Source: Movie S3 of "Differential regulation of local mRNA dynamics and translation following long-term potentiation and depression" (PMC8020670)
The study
The authors track three endogenous mRNAs (Camk2a, β-actin, Psd95) in living cultured rat hippocampal neurons, and test how their movement and translation relate to synaptic plasticity.

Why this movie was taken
It is one of three basic recordings, one per mRNA, in neurons (about 3 weeks in vitro) with no stimulation mentioned. The probe is a molecular beacon against Psd95 mRNA carrying ATTO647N and a quencher; it fluoresces when bound to its target. Single panel, single channel, shown in inverted grey, so dark means fluorescent. No structure is labelled. Widefield (epi-fluorescence) imaging, 100× objective. The methods give 1 frame per second for up to 20 min and a field of about 133 × 133 µm (130 nm pixels). No clock or scale bar is printed; the file has 1201 frames but only about 401 distinct ones, so the real time covered is unsure.

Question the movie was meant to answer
Where does the beacon signal appear in living neurons, what does it look like, and how does it behave over time?

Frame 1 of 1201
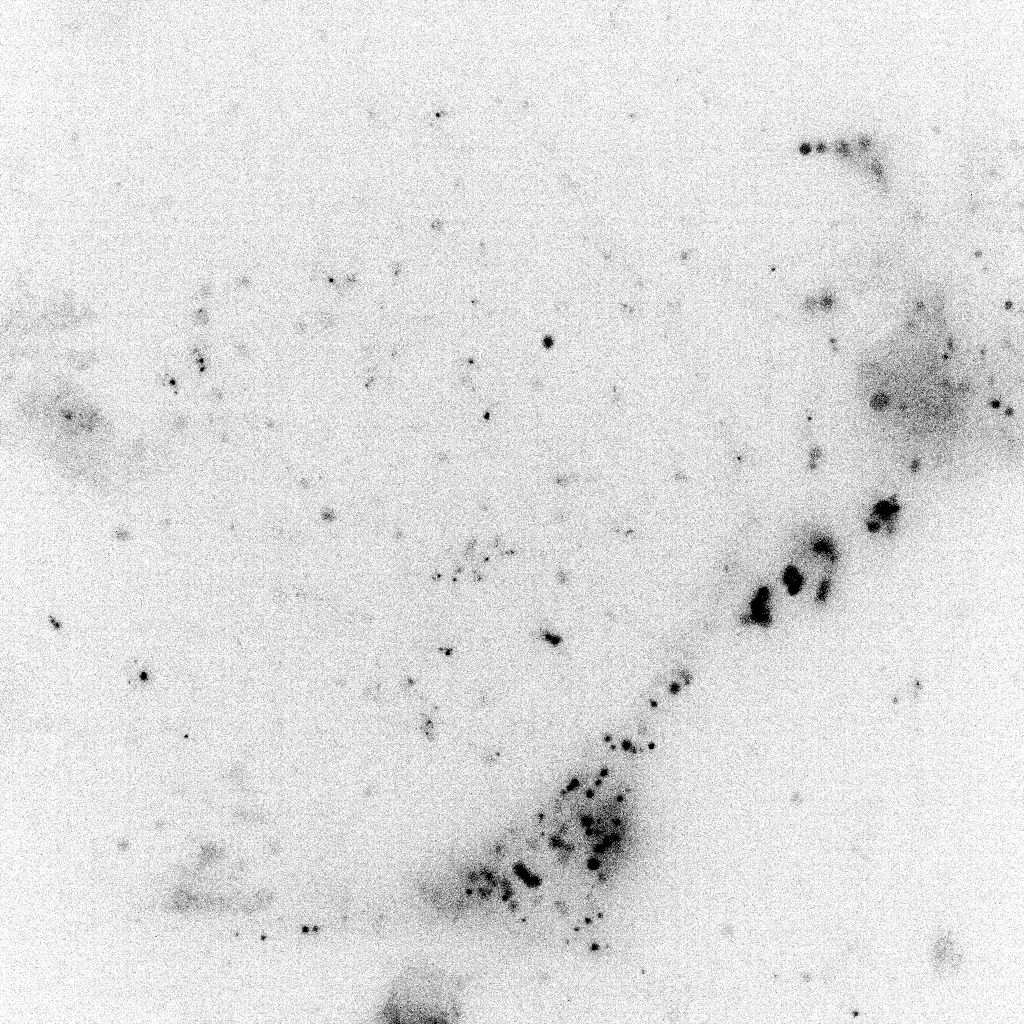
These are hippocampal neurons about three weeks in culture, old enough to carry branched dendrites and spiny synapses. Psd95 mRNA encodes a scaffold protein that anchors glutamate receptors in the postsynaptic density. From other work, neurons transcribe it in the nucleus, package it with RNA-binding proteins into granules, and motors carry some of these along dendritic microtubules, where local translation can supply nearby synapses. The beacon's fluorophore is quenched until the probe opens on its target, so signal should report Psd95 mRNA, and the recording asks where that mRNA sits and whether it travels, with no stimulation mentioned.

At the start, the best-focused cell concentrates the signal in what is probably its soma, as many puncta over a diffuse haze. A line of further puncta leads away for tens of micrometres, probably inside a dendrite, towards a second, hazier cell body. Sparse puncta elsewhere may lie in thin neurites that the probe does not outline. The small spots could be single mRNPs or granules. The clumps several micrometres across are too large for one mRNP; they could be clustered granules, but also beacon trapped or degraded in endosomes and lysosomes. One frame cannot separate these, nor show which particles move.

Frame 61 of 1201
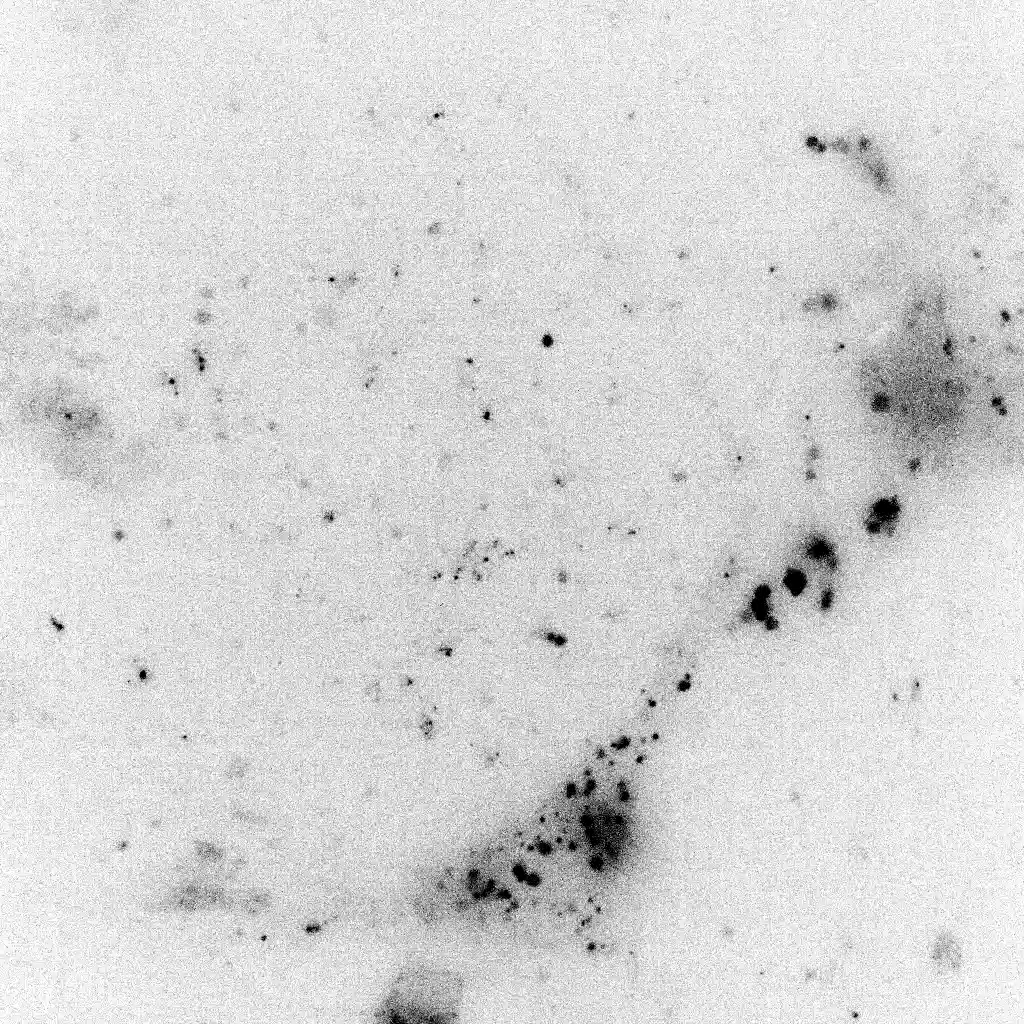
The neuron is rearranging its beacon-positive particles locally, with no obvious net export. In the probable soma and at the base of its dendrite, puncta change position and grouping between samples. One small group at the dendrite base seems to advance a few micrometres outward and then fall back, although identities are uncertain in this crowd. Further out, two neighbouring puncta come together into one unresolved spot, which could be docking, fusion or simple overlap.

The large dendritic clumps change outline slightly but stay in place, and most sparse puncta elsewhere hardly move. Because neighbours behave so differently, stage drift cannot explain the rearrangement.

Opposing microtubule motors, interrupted by pauses and tethering, could probably produce such back-and-forth movement, but confined diffusion is possible too. Anchored mRNPs would stay still, as would probe stuck to the coverslip. Endolysosomes also move in both directions, so mobility alone does not establish that these particles are Psd95 mRNPs.

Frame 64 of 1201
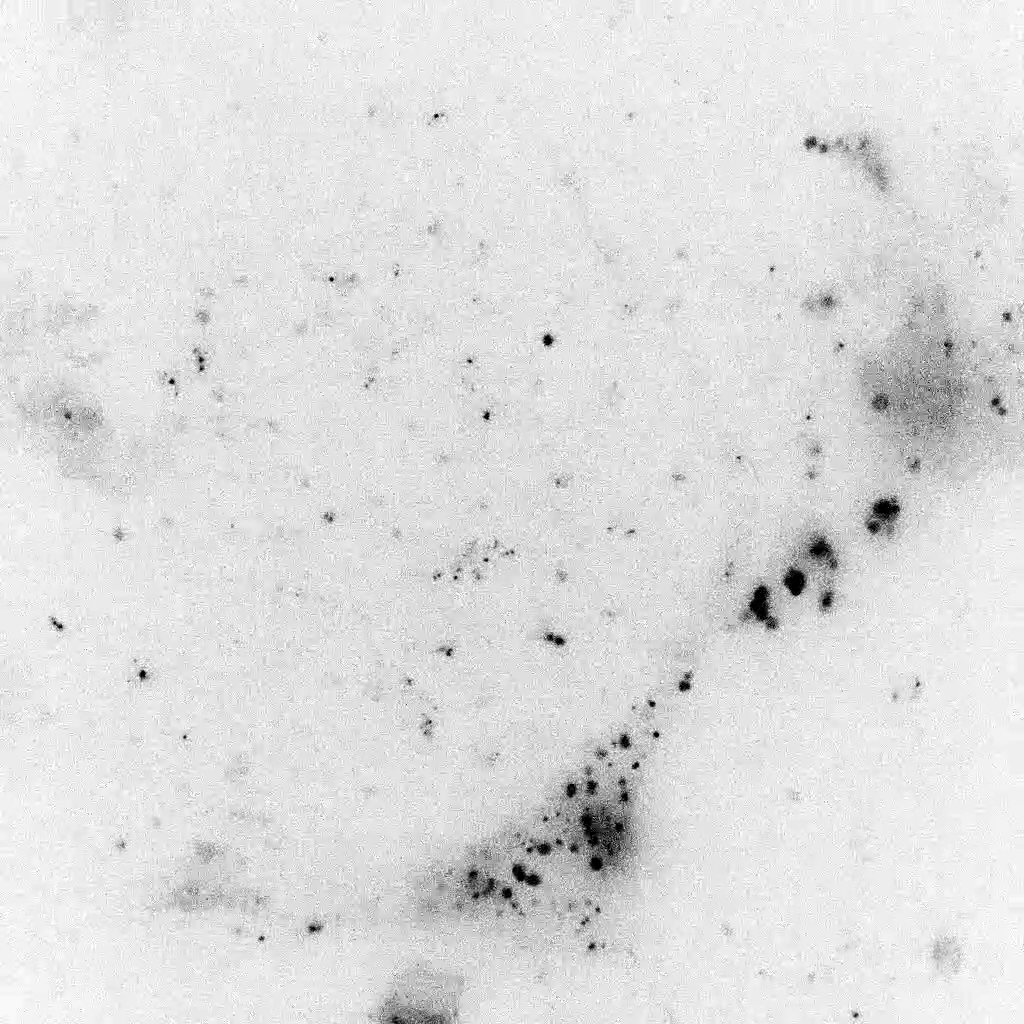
The neuron keeps its particles mostly in place over this very short interval, with small rearrangements limited to the soma and the dendrite base. There, one small punctum shifts by just under a micrometre, roughly back toward the soma, while the punctum beside it barely moves. A nearby elongated spot becomes rounder, and a touching pair separates more clearly, so at least some of these bodies are several particles that overlap or sit loosely together rather than one fused granule.

A motor could probably carry a granule or an endolysosome that far within a second or so, but a single step with uncertain timing cannot distinguish transport from a diffusive hop. The large dendritic clumps and the scattered puncta hold position, which fits tethering, or simply large or stuck objects. The signal fades across all cells at once as the image texture changes, so this is not evidence of mRNA loss.

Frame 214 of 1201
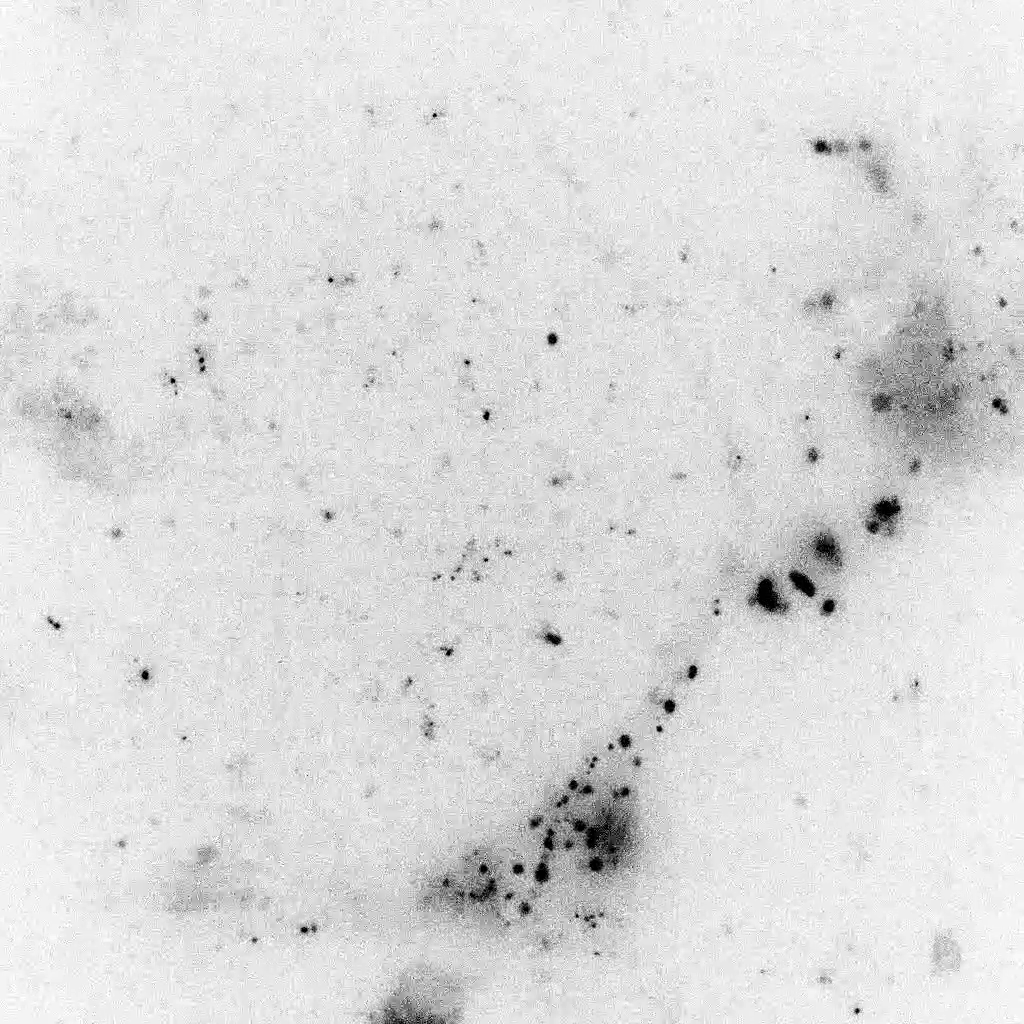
The neuron now carries a large particle well out along its proximal dendrite. A large punctum leaves the dendrite base early, advances in uneven steps with brief slips back of 1-2 µm, pauses, then moves outward again more slowly. If it is one particle, its net gain is roughly 12 µm from the edge of the soma, though crowding at the start leaves its origin uncertain. Late in the interval a fainter particle farther out runs nearly 6 µm towards the innermost clump. This weakens my earlier impression of purely local shuffling, but two particles do not establish net export.

A path that keeps to the dendrite, with runs, reversals and stops, suggests motors on microtubules better than free diffusion. The mixed microtubule polarity known in proximal dendrites, or opposing motors on one cargo, could probably produce the reversals.

Somatic puncta regroup while the diffuse haze beside them persists. The dendritic clumps stay in place but reshape: the middle one goes from rounded to elongated and stays so, suggesting deformable or composite bodies. Scattered puncta mostly hold still. Endolysosomes could behave likewise, so cargo identity remains open.

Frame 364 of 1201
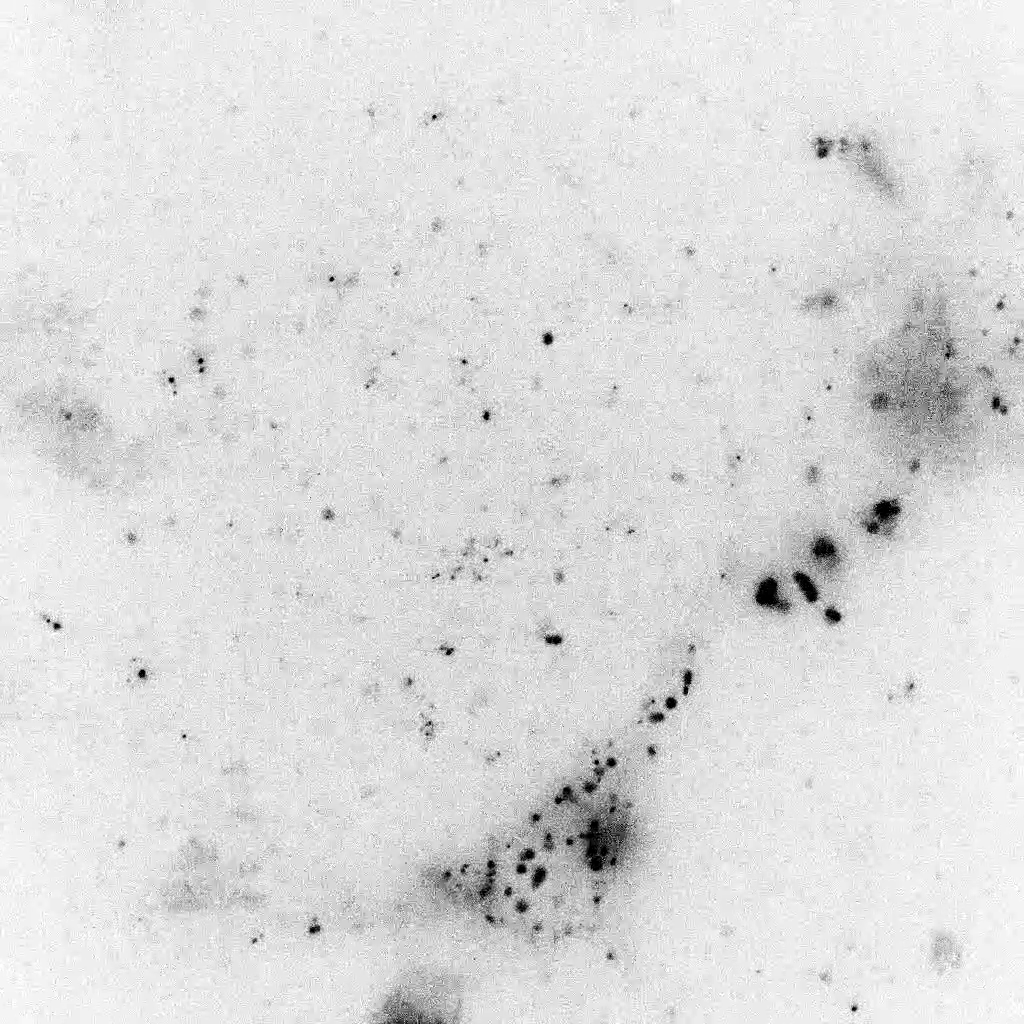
The neuron now holds some particles on the proximal dendrite while others shuttle around them, giving little clear net export. One large punctum stays within roughly half a micrometre, whereas the compact body just beyond it resolves early into two or three particles spread over about 4 µm. Their spacing keeps changing, and by the end they have closed up again into an elongated spot. Loose association or overlap fits this better than stable fusion.

Nearer the soma, a large punctum at the dendrite base retreats about 3 µm early on, while later a small particle seems to leave the base and move about 4 µm outward to gather beside the held punctum, though crowding makes both identities uncertain. A faint pair farther out becomes a single spot that edges about 2 µm outward and fades from view, and a similar faint spot is back beside the innermost clump by the end.

Such neighbouring differences probably reflect particle-by-particle switching between motor-driven runs, diffusion and tethering. Tethered mRNPs could remain available for local translation, which the beacon does not report. The large dendritic clumps shift and reshape slightly without dispersing, and somatic puncta keep regrouping; endolysosomes could do the same.

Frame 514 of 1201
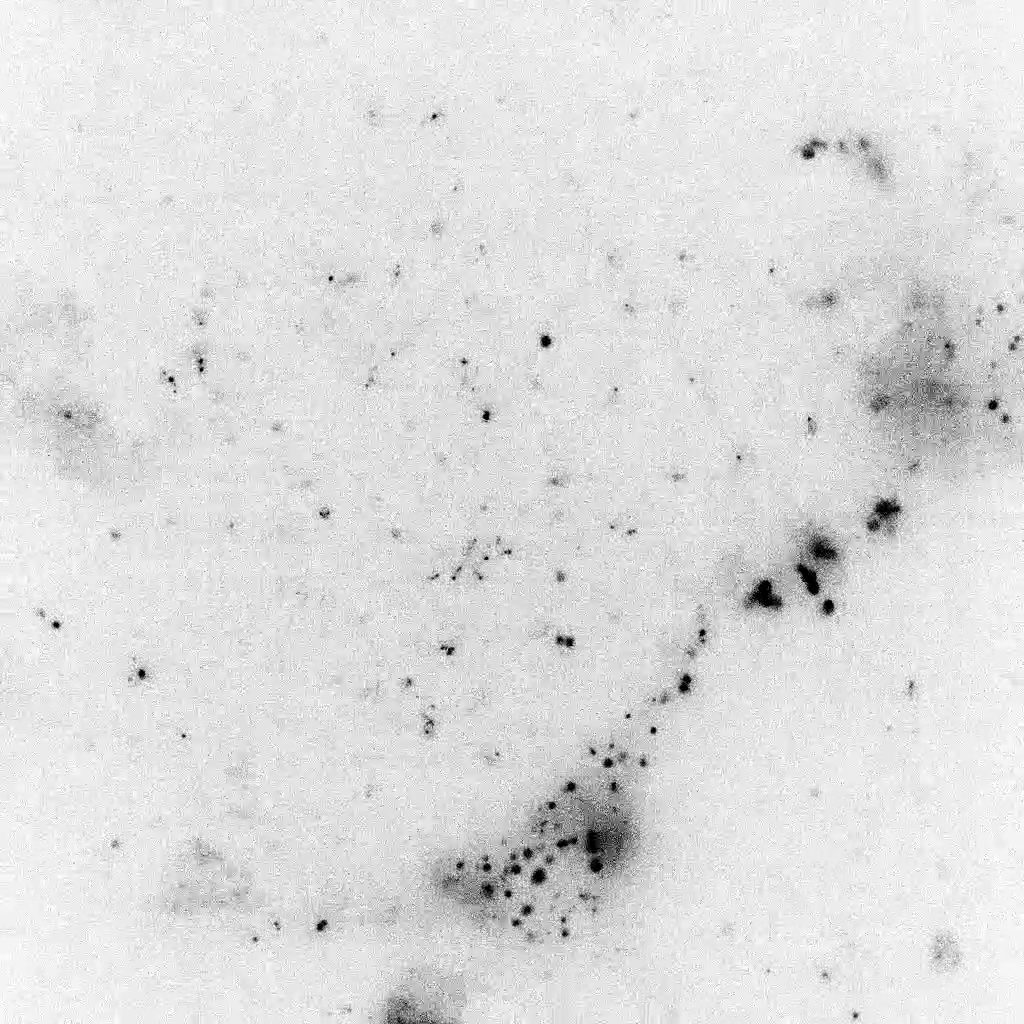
The neuron is moving dendritic particles in both directions at once, so the net flow along this dendrite remains small. The large punctum held still in the last interval lets go and shifts about 2.5 µm outward, while a compact particle about 5 µm beyond it shifts somaward; late in the interval they close into a touching pair and stay together. Anchoring here is therefore temporary. Meanwhile a small particle appears beside the large clumps, lingers, then travels roughly 5-6 µm toward the soma, if it is the same body throughout. Opposing motors on microtubules probably explain such delayed, dendrite-aligned motion better than bulk flow. The touching pair could be docked or merely overlapping.

Beyond this dendrite, a doublet among the scattered puncta shifts by about 3 µm, separates to about 3.5 µm, then closes up again. It is therefore not simply probe stuck to the coverslip, and may lie in an unseen neurite, although most scattered puncta still hold position. The large clumps reshape without dispersing. Somaward return suits both recycled mRNPs and endolysosomes heading for degradation, so cargo identity stays unresolved.

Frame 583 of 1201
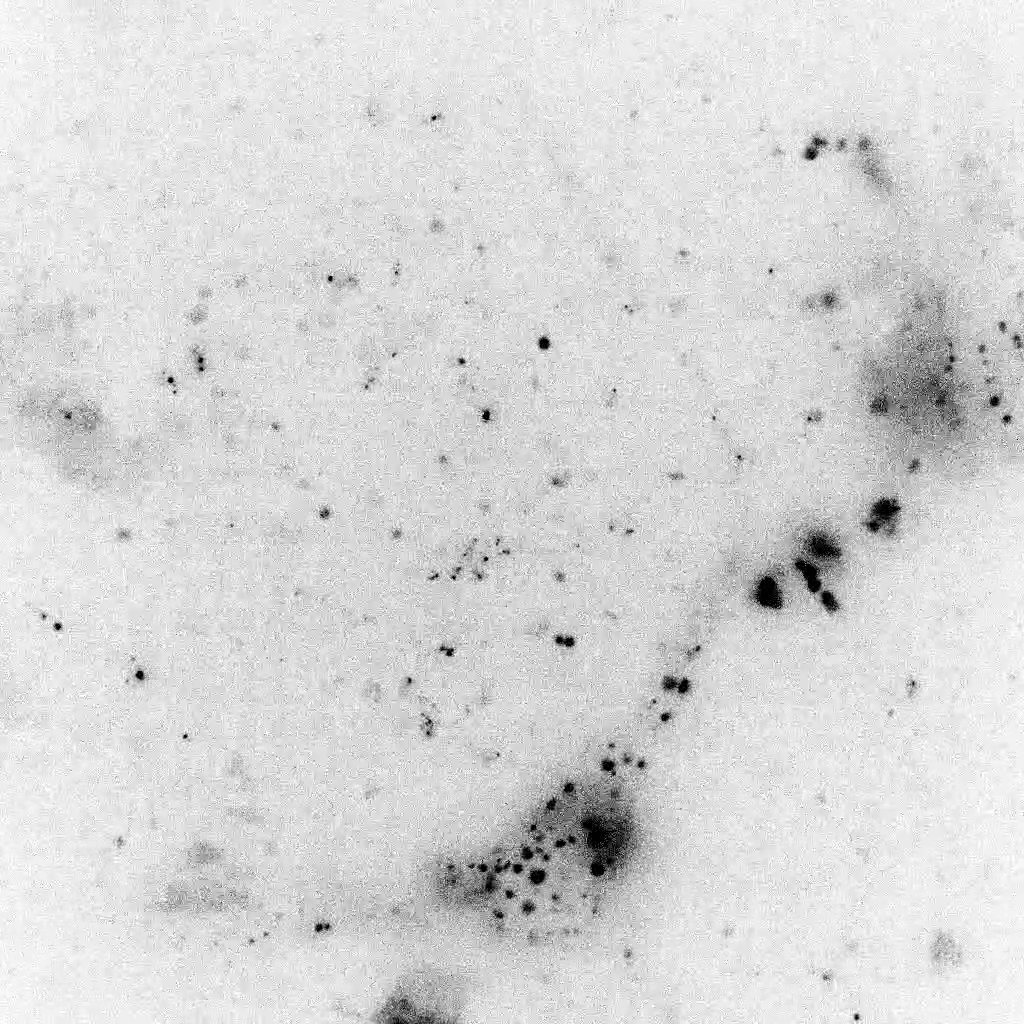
The neuron keeps one dendritic body anchored while smaller particles travel to it from farther out, so transport still looks selective rather than like bulk flow. The touching pair now forms a dense, slightly elongated body that stays together and mostly within about half a micrometre. Farther out, the small particle returning somaward splits in two early: the leading part runs a further 4 µm or so toward the soma and then lingers just outside the dense body, while the other stops sooner. Late on, that arrival and a fainter particle from the somaward side come together beside the dense body, so by the end a companion sits just under 2 µm away. The companion is thus probably a gathering of newcomers rather than a lost partner of the pair. A particle on the somaward side stays nearly still, then moves about 2 µm outward late. Tethering with intermittent motor engagement would probably produce this wait-and-go pattern, although short hops could be diffusive.

Somatic puncta keep regrouping. The outer dendritic clumps round up or elongate without dispersing, again suggesting composite or deformable bodies. Beacon-filled endolysosomes could do this as readily as clustered mRNPs. Most scattered puncta hold position.

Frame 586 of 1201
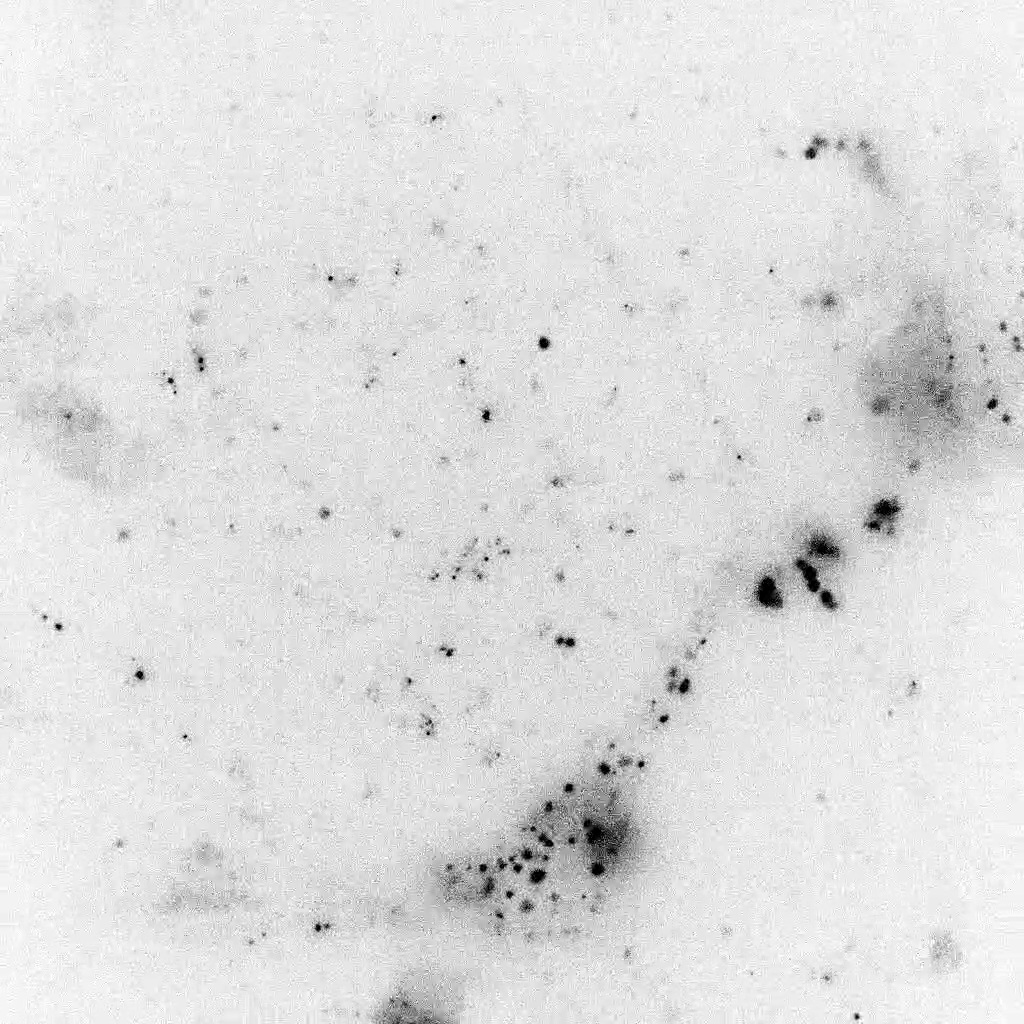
The neuron briefly loosens a particle group in its dendrite while the surrounding bodies stay anchored. The companion beside the anchored dense body, a single spot at the previous sample, now appears as two fainter spots just under 2 µm apart. It was therefore probably at least two particles lying together, which extends the case for loose association over fusion, though one sample cannot show whether the separation lasts.

Just farther out, an elongated spot resolves into a small particle about 1 µm farther from the soma and a fainter one left behind. At the dendrite base, a large punctum slips roughly half a micrometre somaward, and a somatic pair breaks up as one member apparently moves 1–2 µm to join other puncta. Motors could cover these distances between samples, but so could short diffusive hops.

The large clumps and most scattered puncta hold position. The slight fading of haze and faint spots accompanies an image-wide texture change, so it does not indicate mRNA loss.

